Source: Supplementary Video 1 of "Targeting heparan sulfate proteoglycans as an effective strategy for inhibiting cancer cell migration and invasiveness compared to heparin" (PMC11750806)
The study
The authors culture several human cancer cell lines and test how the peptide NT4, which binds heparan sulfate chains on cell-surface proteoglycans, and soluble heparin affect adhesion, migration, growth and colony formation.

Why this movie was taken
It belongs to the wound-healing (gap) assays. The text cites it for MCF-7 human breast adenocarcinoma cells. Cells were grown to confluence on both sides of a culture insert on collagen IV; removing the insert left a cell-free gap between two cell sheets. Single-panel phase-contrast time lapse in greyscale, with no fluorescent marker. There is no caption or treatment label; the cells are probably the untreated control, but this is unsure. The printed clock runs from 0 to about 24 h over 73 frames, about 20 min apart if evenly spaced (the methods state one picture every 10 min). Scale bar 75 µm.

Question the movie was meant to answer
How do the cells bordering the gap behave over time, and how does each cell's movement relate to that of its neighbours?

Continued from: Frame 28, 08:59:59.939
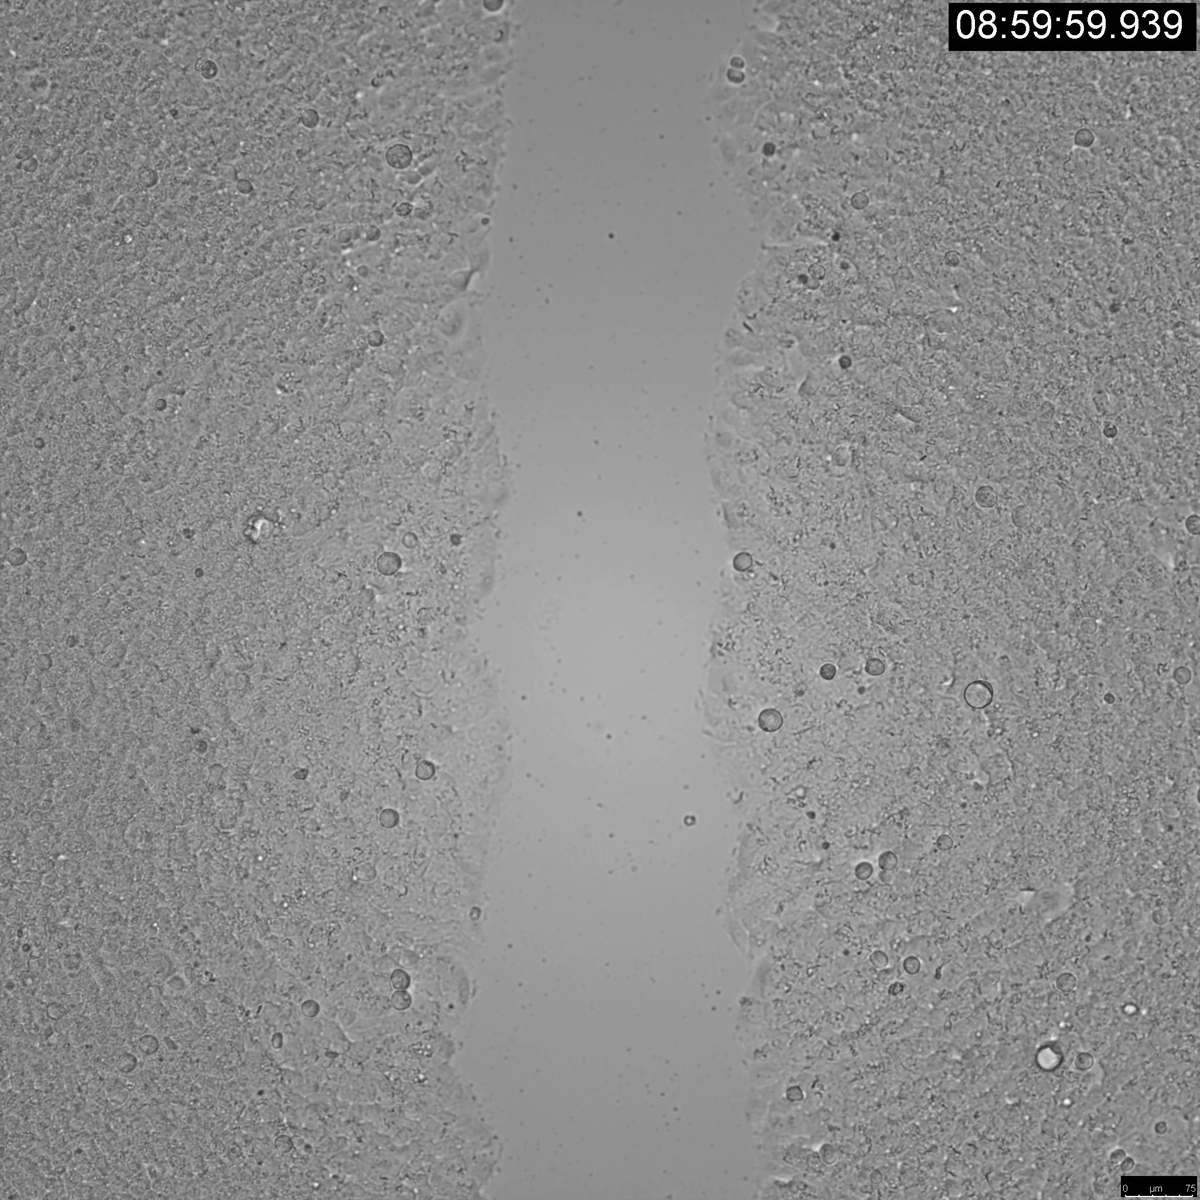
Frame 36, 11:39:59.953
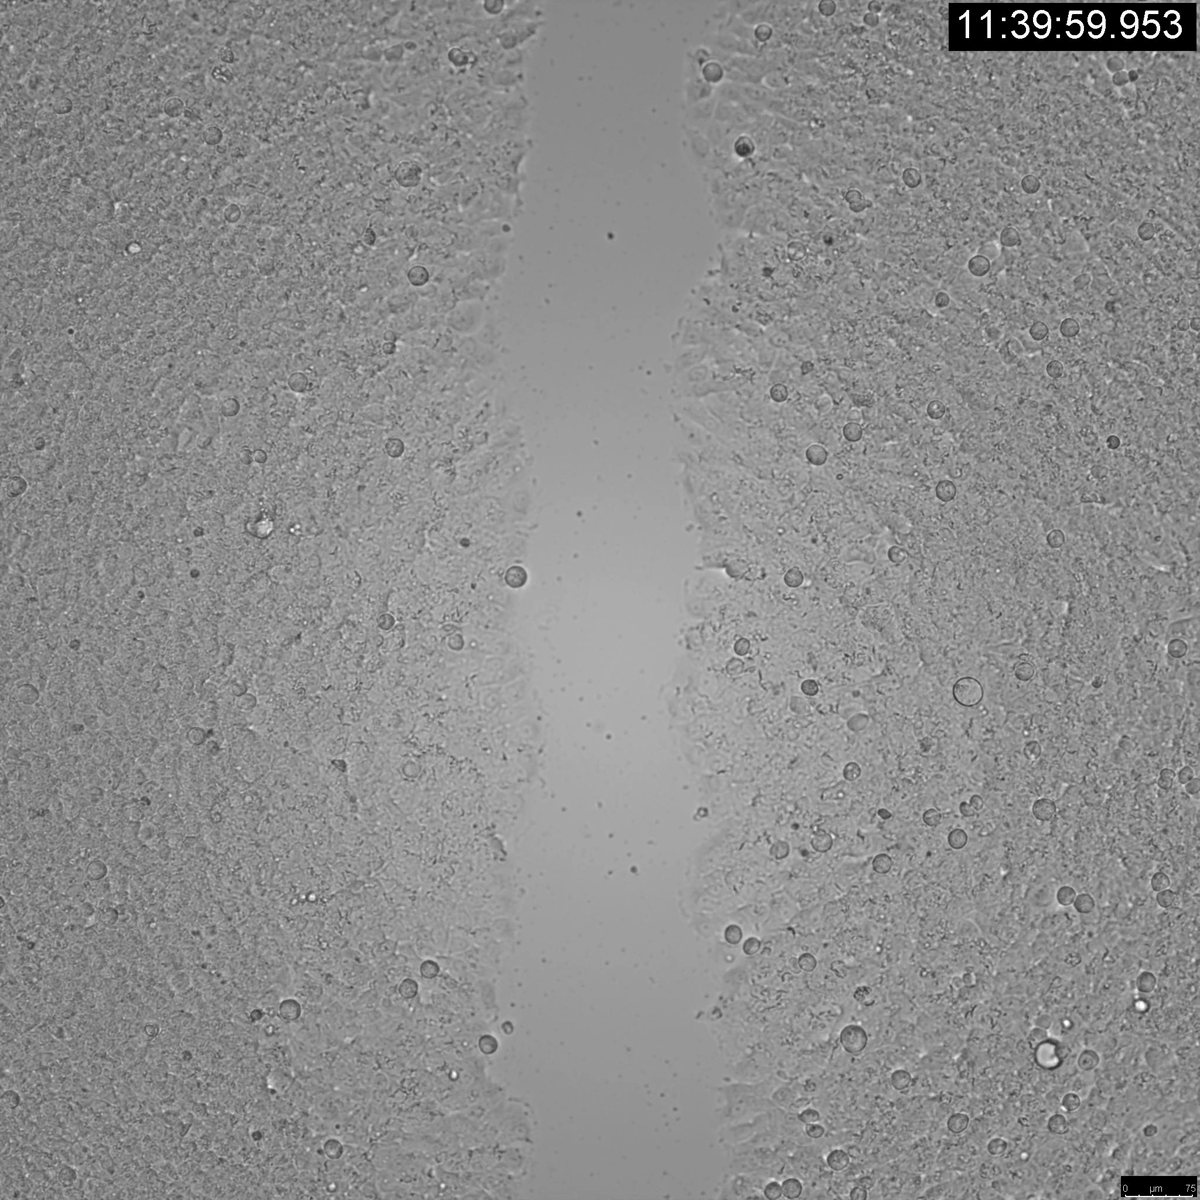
The sheets keep closing as joined fronts while more of their cells round up, many to divide. The gap narrows from about 255 to 190 µm, each front gaining roughly 30-35 µm (about 12 µm per hour), so the pace holds. Movement still fades with depth: cells near the margins flow at about 9-11 µm per hour, those 200-250 µm back at about 5, and those 300-400 µm back at 1-4.

Rounded cells increase markedly, above all in the right sheet, with several close pairs. At the right border, a cell that had been round for an hour becomes two small touching bodies at 9:20 and flattens by 9:40. About 65 µm behind the left front, another gives way to two smaller, touching ones at 10:40 that flatten from view within 20 minutes, and a cell near the left edge does the same between 11:20 and 11:40. These sequences show division within the moving margin, though other round cells could be loosening or dying. One more cell rounds up at the left margin at 11:20 and remains there. Division may supply cells, but the steady advance looks mainly migratory. The right front has reached a small loose body that had long sat in the gap; no border cell clearly leaves alone.

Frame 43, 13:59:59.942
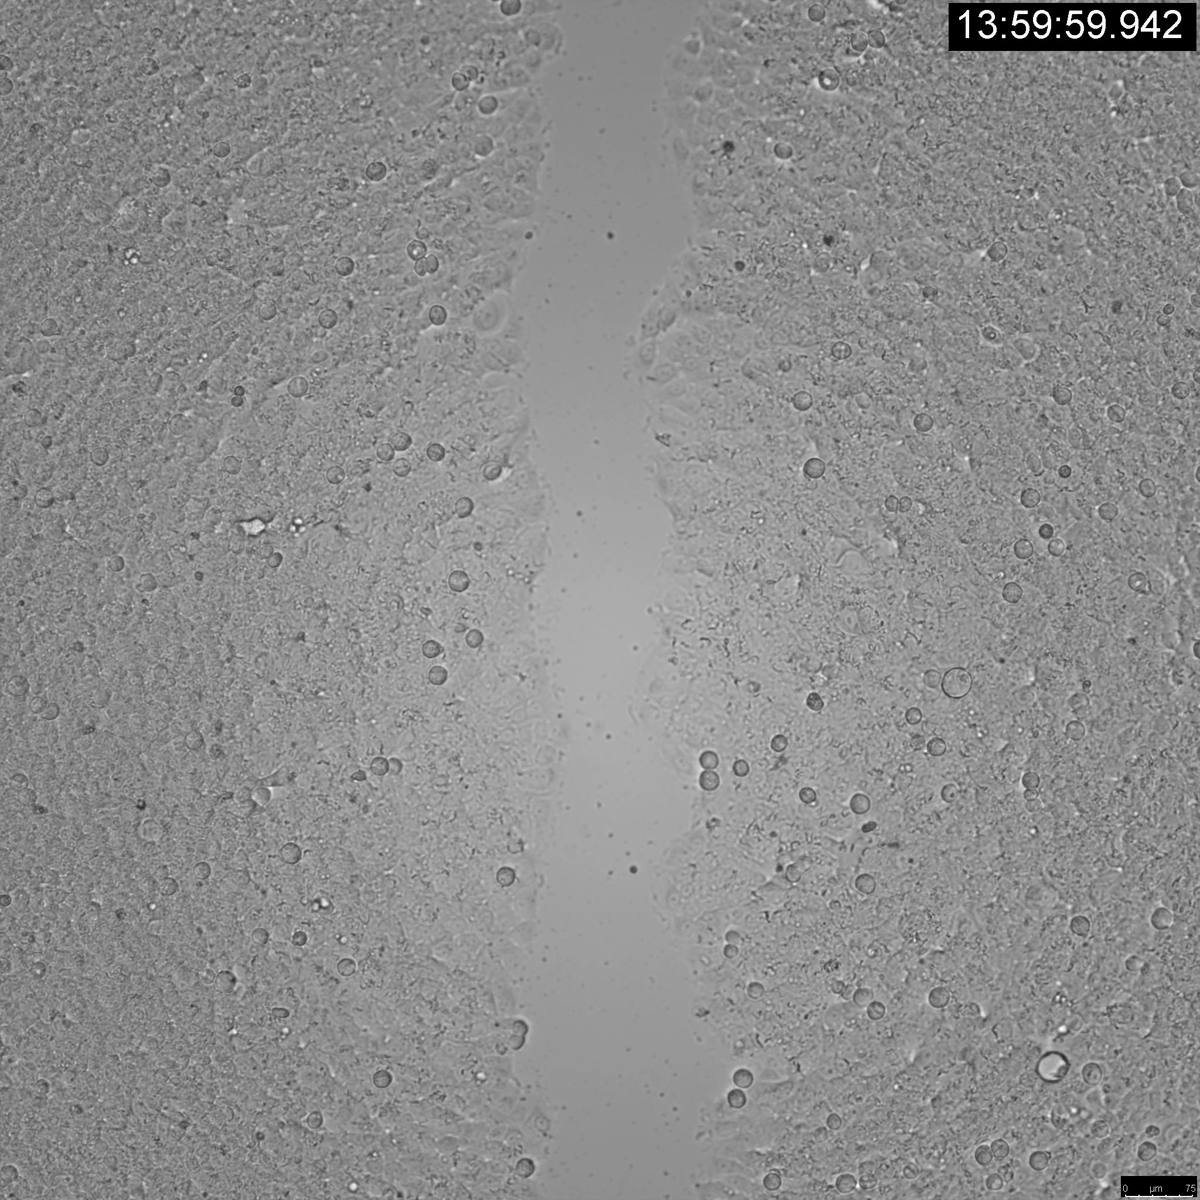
The two sheets are still closing as joined fronts while cells divide within the moving border. The gap narrows from about 190 to 137 µm, or about 11 µm per hour per front, close to the earlier pace. In the upper part the right front surges about 45 µm as a multicellular bulge, so the leading group shares its advance unevenly with its neighbours. Cells near the margins flow at about 8-11 µm per hour, those more than 300 µm back at only 1-2, so movement still fades with depth.

The round cell at the left margin becomes two small touching bodies at 13:00 and has flattened by 13:20, a clear division at the free edge, after which the front there is continuous again. On the right, a border cell rounds up by 12:00 and stays round; at 13:00 a second cell begins to round up beside it, and by 13:20 both are full-sized. They are therefore probably two neighbours entering mitosis or loosening, not daughters. They sit in a lagging notch between advancing flanks. Rounding probably reduces local grip on the matrix, but the notch was already there. Rounded cells have also multiplied in the left sheet. No border cell clearly migrates away alone.

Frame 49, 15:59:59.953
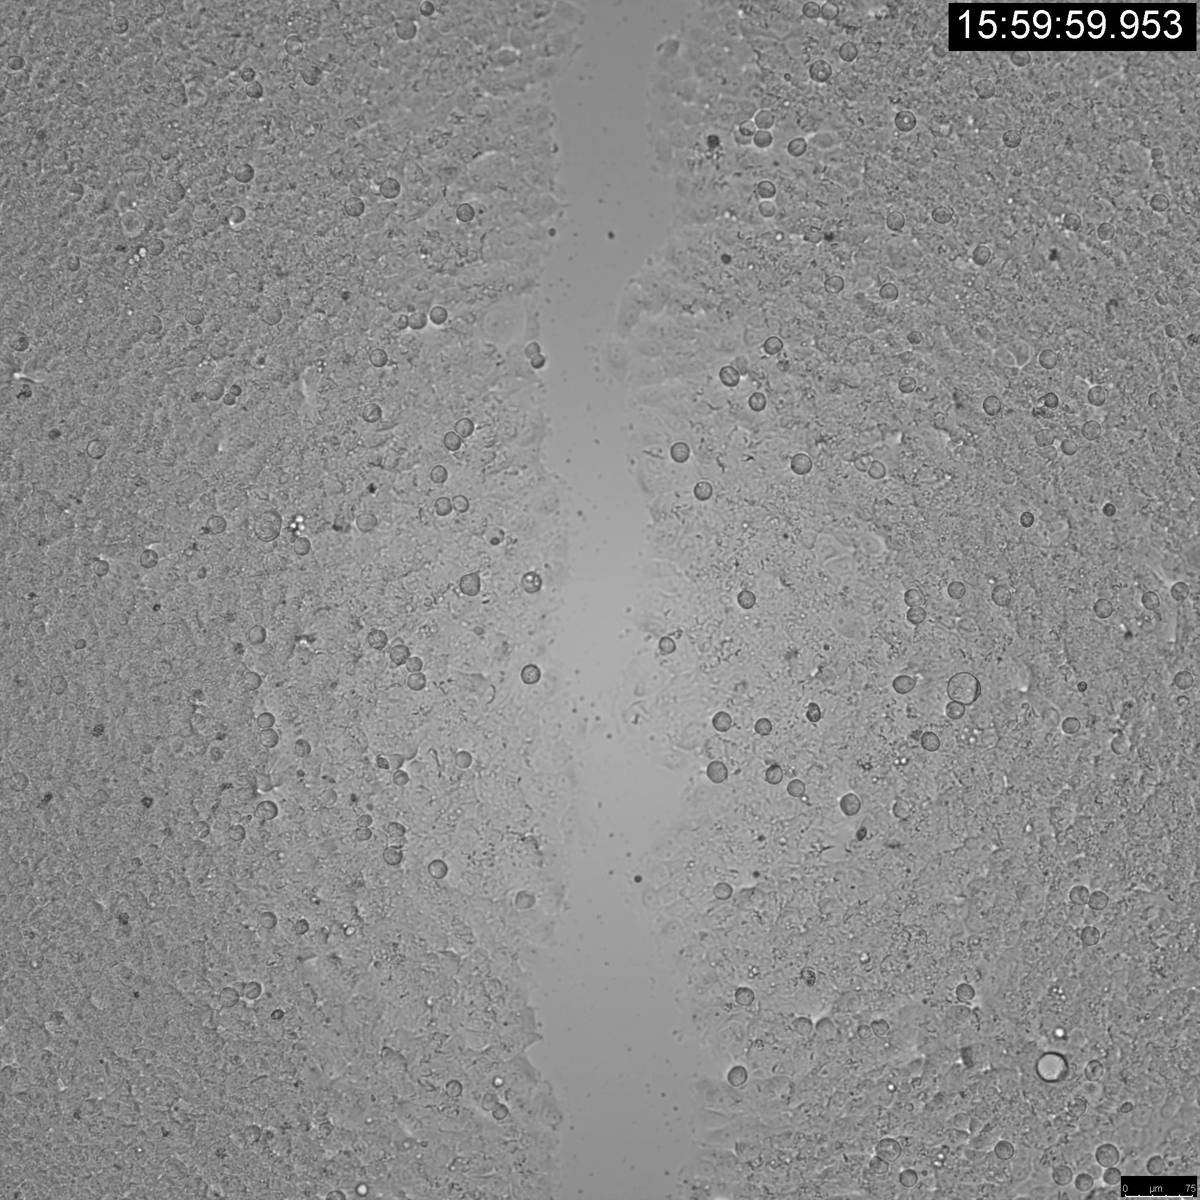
The two sheets are still closing as joined fronts, unevenly and now more slowly. The gap narrows from about 137 to 103 µm, or 8-9 µm per hour per front, and lags in the lower part, where it shrinks from about 190 to 160 µm. Cells within 150 µm of the margins flow at about 7-9 µm per hour, those near 300 µm back at 2-4, so movement still fades with depth. The right-hand bulge gains another 25 µm or so as a multicellular shoulder. On the lower left, a pointed corner beside a concave arc suggests border cells held under tension.

Division continues alongside migration. Beside the right notch, a rounded cell shows a bar like a metaphase plate at 14:20-14:40 and is two small bodies by 15:00; about 90 µm behind the left front, another gives way to two touching ones by 15:40, flattening by 16:00. In the notch itself, one of the two neighbouring round cells shrinks and flattens by 15:40 with no clear daughters, while the other has now stayed round for about four hours. That is far longer than in the cells that divide nearby, so it may be delayed in mitosis or only loosely attached. More cells round up near both margins, but none clearly migrates away alone.

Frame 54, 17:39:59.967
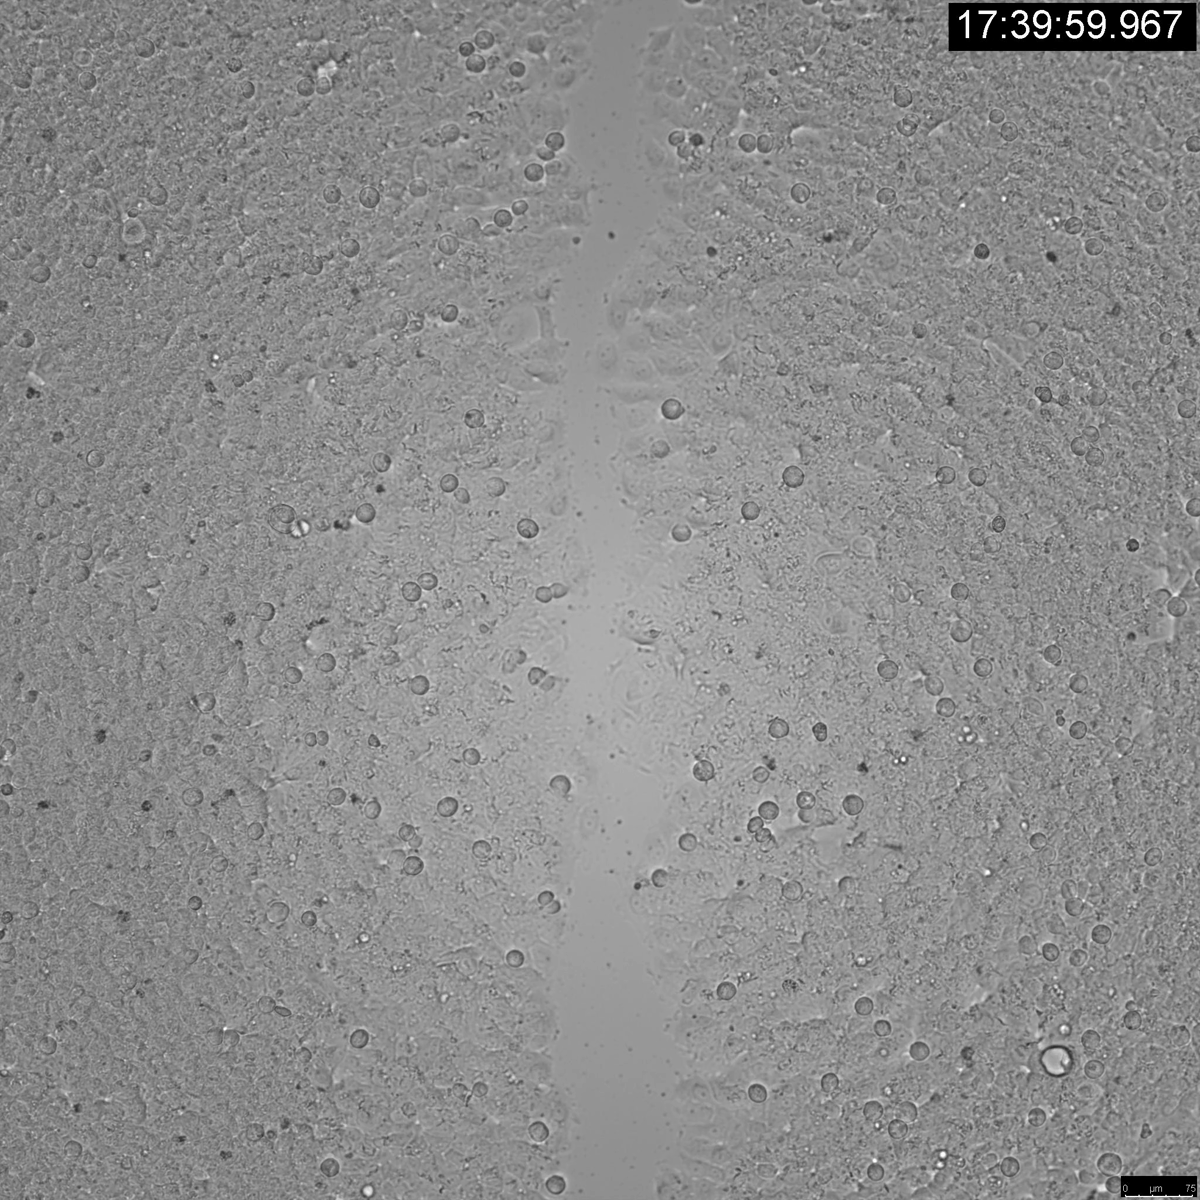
The two sheets are nearing each other as joined fronts, and dividing cells are carried along without visibly breaking the border. The gap narrows from about 103 to 64 µm, and to about 50 µm around mid-height. Each front averages about 12 µm per hour, so the slower pace at 16:00 has not persisted. The lower part narrows from roughly 160 to 117 µm. There, the pointed left corner and its concave arc even out, probably as neighbours pull the lagging cells forward or those cells resume crawling.

Two border cells on the left stay round for at least 80 minutes, drift forward with the front, and by 17:40 each has given way to two smaller, touching cells; the upper one shows a plate-like bar at 16:40. On the right, a round border cell also shows a plate at 16:40, becomes two touching bodies at 17:00 and spreads by 17:20, leaving a dark ragged ridge where it stood. Three divisions in the moving edge leave the fronts continuous, with neighbours probably sustaining the pull. Cells 100-150 µm behind now flow about as fast as the border, while those beyond 300 µm still creep slowly, and no cell clearly leaves alone.

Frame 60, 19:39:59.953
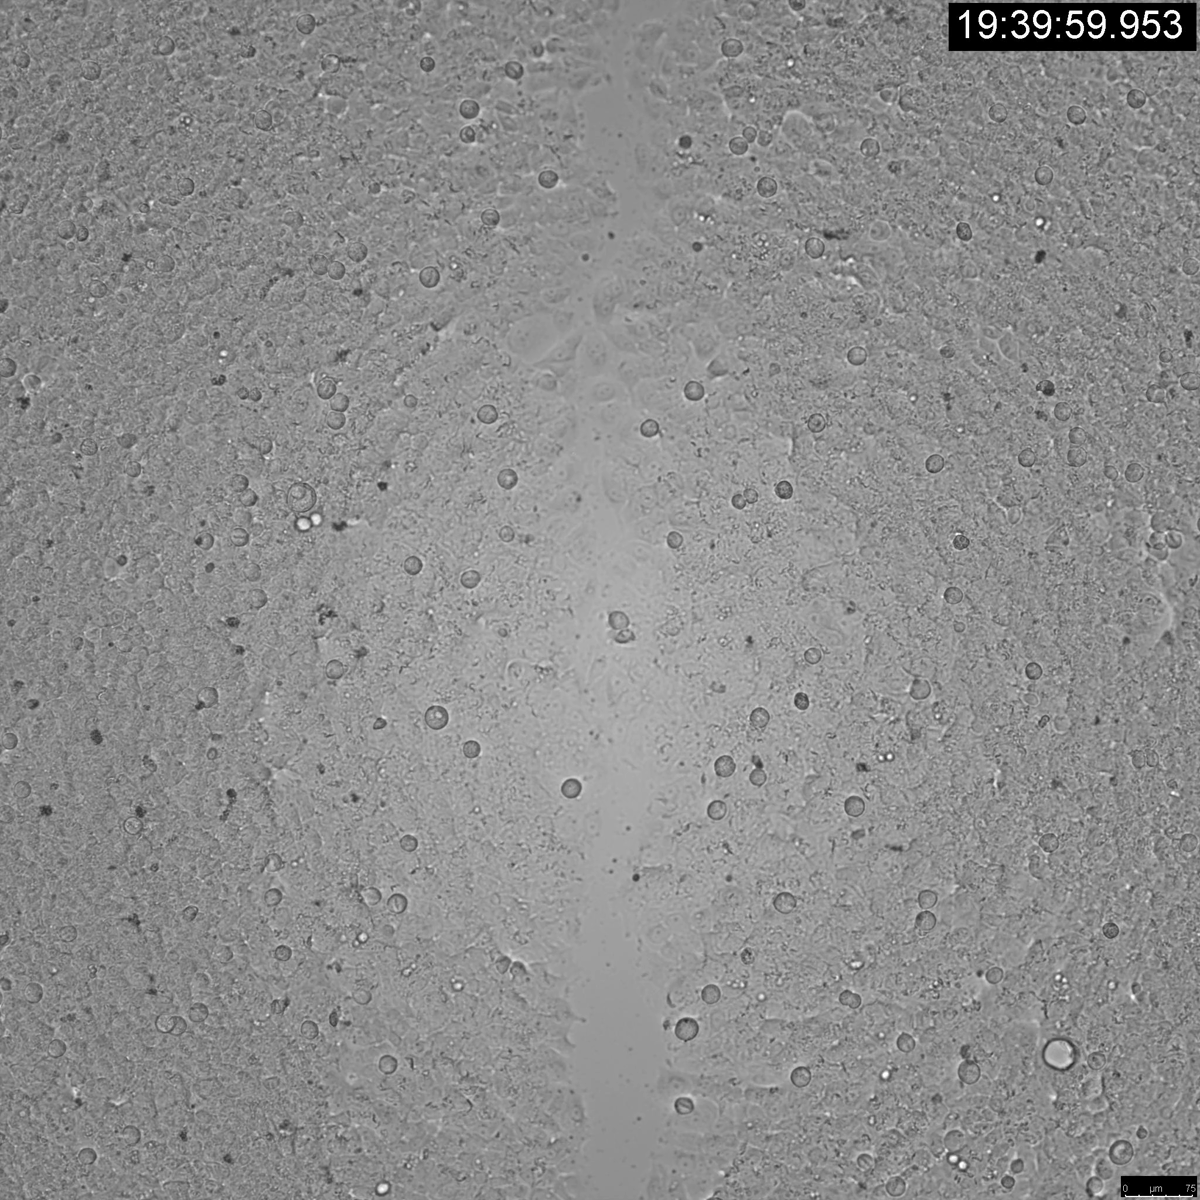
The two sheets appear to have made first contact. In the upper-middle part, the leading bulge of broad, flat cells from the right now abuts the left sheet, splitting the gap into an upper pocket and a longer lower channel. In other epithelia such meetings halt protrusion and build new E-cadherin junctions; here contact is visible but junctions are not, and the thin, faint veils make its extent uncertain. The still-open lower channel narrows from about 117 to 83 µm with both sides advancing, the left slightly more, so meeting elsewhere has not stopped migration.

The daughter pairs at the left border flatten within 20 minutes, supporting mitosis. About 50 µm behind that front, two neighbouring cells round up by 18:20 and divide in turn: one shows a metaphase-like plate at 18:40 and is two small bodies at 19:00, the other is two by 19:20, and both pairs have flattened by 19:40. Another left-margin cell shows a similar bar at 18:20 but stays round throughout, drifting forward about 10 µm, so it is perhaps delayed in mitosis. The dark ragged ridge left on the right is carried into the closing seam, where a round cell newly appears beside it. No cell clearly migrates off alone.

